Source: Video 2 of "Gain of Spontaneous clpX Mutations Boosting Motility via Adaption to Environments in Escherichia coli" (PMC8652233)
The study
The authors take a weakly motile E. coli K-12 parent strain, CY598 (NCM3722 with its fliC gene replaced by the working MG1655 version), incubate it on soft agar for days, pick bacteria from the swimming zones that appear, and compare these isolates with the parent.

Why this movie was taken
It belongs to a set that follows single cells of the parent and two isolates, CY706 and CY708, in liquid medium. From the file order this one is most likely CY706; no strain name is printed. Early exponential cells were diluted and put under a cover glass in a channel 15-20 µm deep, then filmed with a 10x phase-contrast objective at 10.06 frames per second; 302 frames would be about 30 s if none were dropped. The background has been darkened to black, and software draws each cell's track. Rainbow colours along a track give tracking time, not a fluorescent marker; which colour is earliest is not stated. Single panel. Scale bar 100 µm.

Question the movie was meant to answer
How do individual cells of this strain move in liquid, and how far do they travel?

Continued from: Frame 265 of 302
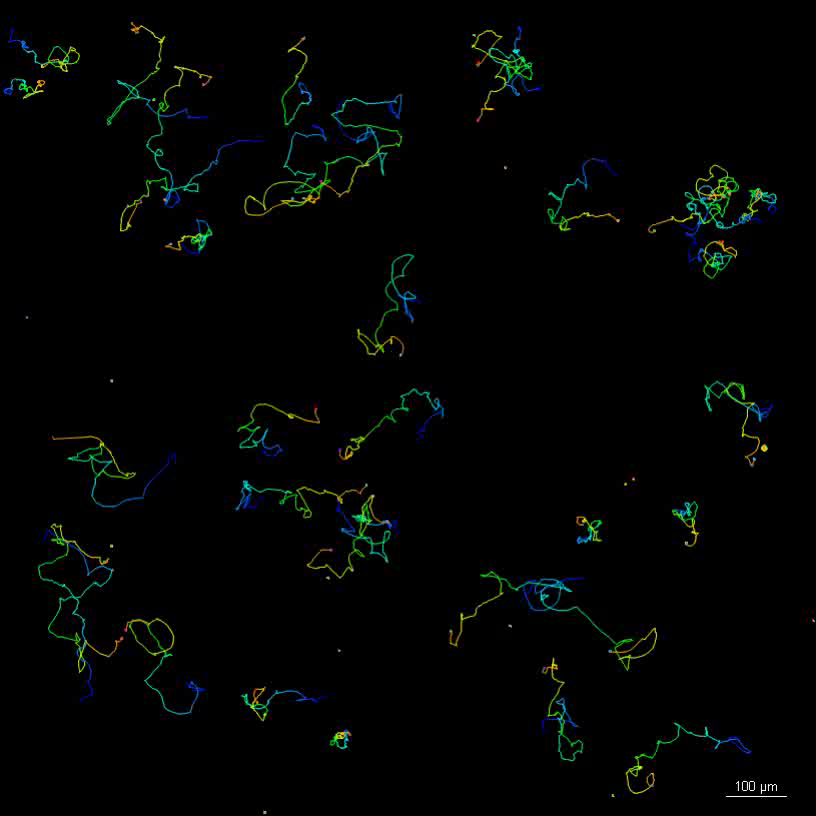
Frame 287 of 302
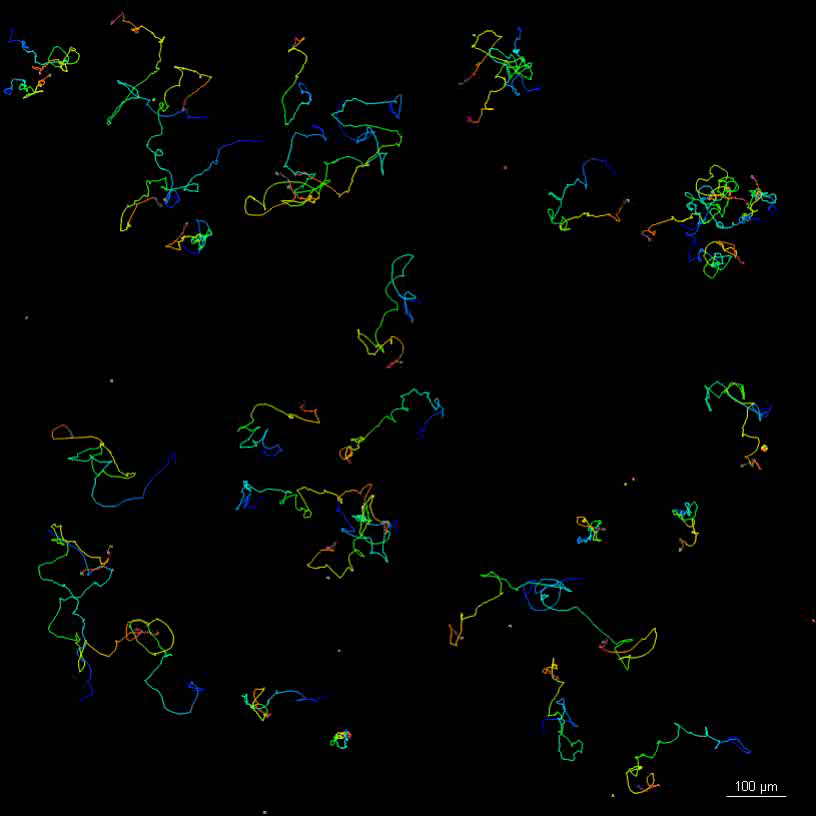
The motors still drive swimmers at about 20-25 µm/s nearly 29 s in, but over these 2.2 s reorientation again costs many of them distance. One cell runs roughly 50 µm almost straight after a corner, and another makes a run of about 45 µm away from its old tangle, so their bundles probably stayed together for longer than a typical run. The swimmer regained after its detection gap curls round and heads back, covering about 50 µm at an ordinary pace, which supports the view that the earlier jump was a tracking artefact. Several others turn back within 20-30 µm, by sharp corners or hooks.

The cell that had circled twice and its neighbour now share the old loop, so their identities are no longer secure. Another track reaches a fixed cell on the glass; brief contact, or a swap of identity, could explain it. Most other fixed cells remain in place.

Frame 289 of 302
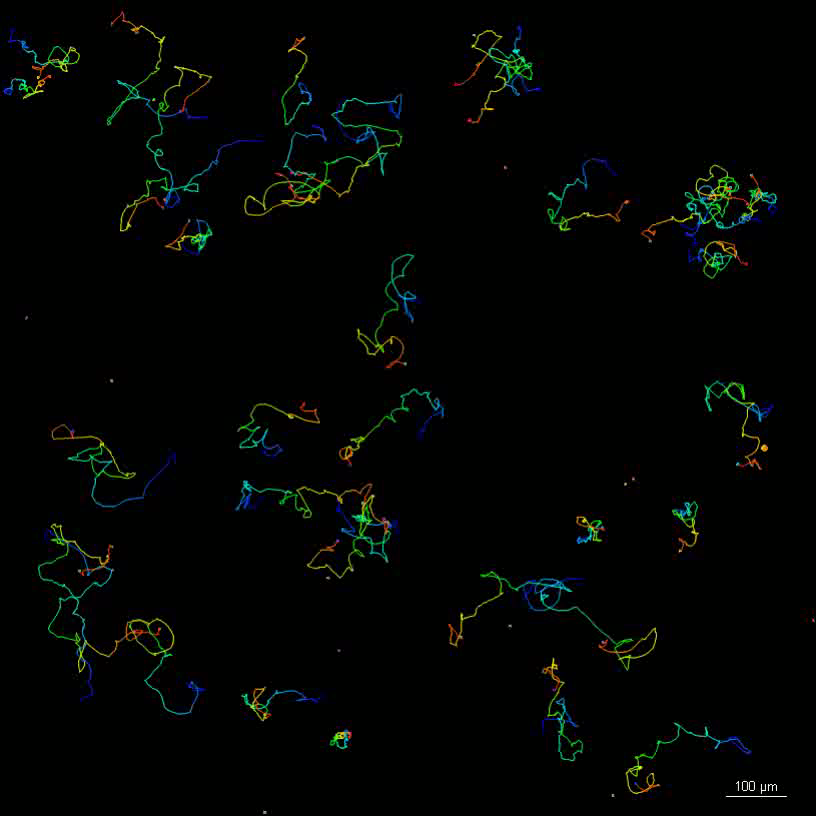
Little changed, because 0.2 s is well under a typical run of about 1 s: bundles that were pushing cells mostly go on pushing them. Several swimmers, including one at the edge of the dense tangle and one leaving an old tangle of paths, add roughly 4-8 µm on nearly the same headings. That is compatible with the earlier 20-25 µm/s, given the error in so short a step. One of the two cells in the old loop also moves on by several micrometres, but this does not settle which cell it is.

Other swimmers barely advance. An *E. coli* tumble typically lasts 0.1-0.2 s, so some could be reorienting now, but a short pause, swimming in depth or uncertain detection would look the same. The isolated fixed cells stay put, still consistent with attachment to the glass. The interval therefore supports continued propulsion, without adding to what is known about turning.

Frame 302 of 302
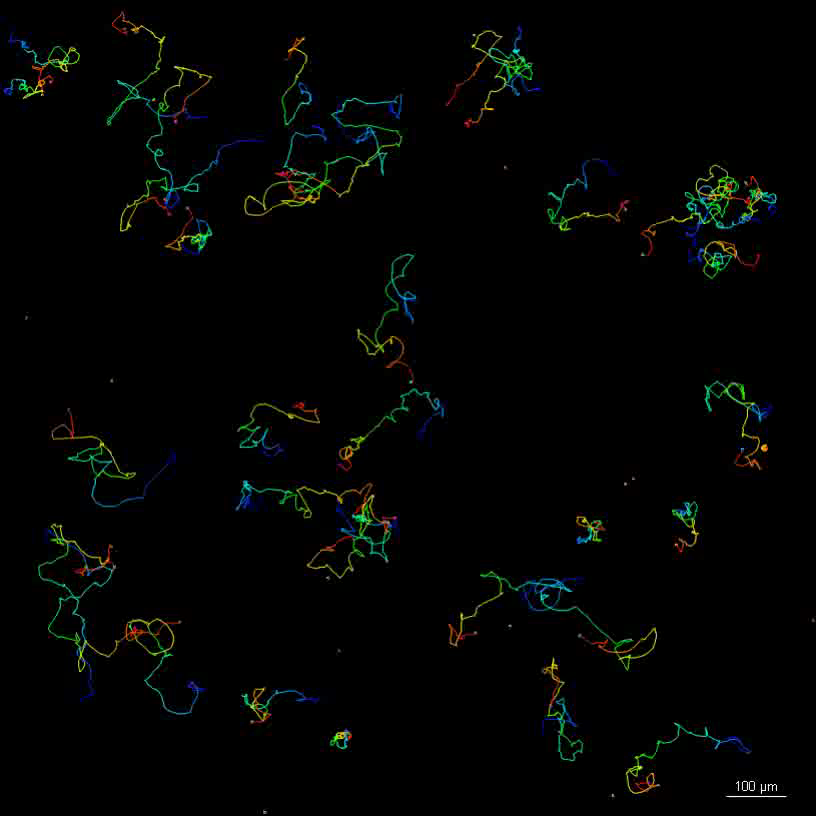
The flagellar motors end the film as strongly as they began: in the last 1.3 s several cells run 30-40 µm on steady headings, roughly 25-30 µm/s. One of the two cells in the old loop leaves almost straight, though its identity stays unsettled. A cell near the wavy track swims out on a gentle bend, while one beside the dense tangle hooks round and gains little, so reorientation still competes with propulsion.

Over about 30 s, cells swimming at similar speeds end up spread very differently. One with no obvious identity swap finishes about 200 µm from its start, whereas the tightest tangle spans only about 35 µm. Turn timing, wall guidance and stalls probably explain much of that difference.

The dozen or so isolated fixed cells never leave, still fitting attachment to the glass. Most cells here therefore have working flagella; whether more do so than in the parent, or swim faster, needs the companion movies.

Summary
Each *E. coli* cell swims by turning helical FliC filaments with ion-driven motors. Runs and turns, known in *E. coli* to come from bundling and CheY-P-triggered tumbling, make a persistent random walk; the flagella themselves are not seen. By 1.1 s about two-thirds of roughly 54 cells had laid down directed paths, far beyond Brownian motion. By 5 s, sharp corners and smooth arcs had separated path length from distance gained. From 9 to 21 s, tangled cells escaped on runs of about 70-110 µm while others made U-turns, retraced paths or closed loops. From 21 to 25 s, looping and brief stalls also limited spread. Propulsion showed no clear fading: runs were still about 20-30 µm/s in the last second. About a dozen isolated cells stayed put throughout, most probably held on the glass. Turning and stalls, more than motor strength, probably set each swimmer's spread.

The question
The movie answers partly. Most cells swim vigorously, alternating runs with sharp or smooth turns; runs are typically 20-30 µm/s (frames 12, 52 and 302), and with turns and stalls included the median half-second speed is about 19 µm/s for most of the film. Frames 52, 211, 265 and 302 show the spread growing unevenly: over about 30 s, one swimmer with no obvious identity swap ends about 200 µm from its start, a typical swimmer ends roughly 100 µm away, and the tightest tangle spans only about 35 µm. Drawn paths can reach several hundred micrometres. Crossings, detection gaps and unseen depth make some distances uncertain. The strain is unprinted, and no parent cells appear here, so improvement over CY598 cannot be judged.

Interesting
1. Several swimmers close loops about 20-65 µm across, and arcs curve in both senses (frames 52, 211 and 265). This could be hydrodynamic guidance by the two channel walls. I am moderately confident. Three-dimensional tracking, or filming in a much deeper chamber, should link loop sense to the nearer wall or remove the loops.

2. Cells at similar speeds differ greatly in confinement, and some tangled cells later leave on long runs. Fluctuating CheY-P, and so clustered tumbles, could explain this. The difference is clear, but the cause is a guess. Minutes-long tracking, a *cheY* deletion and single-cell signalling FRET would test whether it is lasting or transient.

3. About a dozen cells stay fixed, yet one initially still cell swims off (frame 52), and others pause and resume (frame 249). Reversible adhesion is plausible, with moderate confidence; detection errors could mimic pauses. Flagellar staining, passivated glass and a *fimH* deletion would separate adhesion from missing flagella or stopped motors.

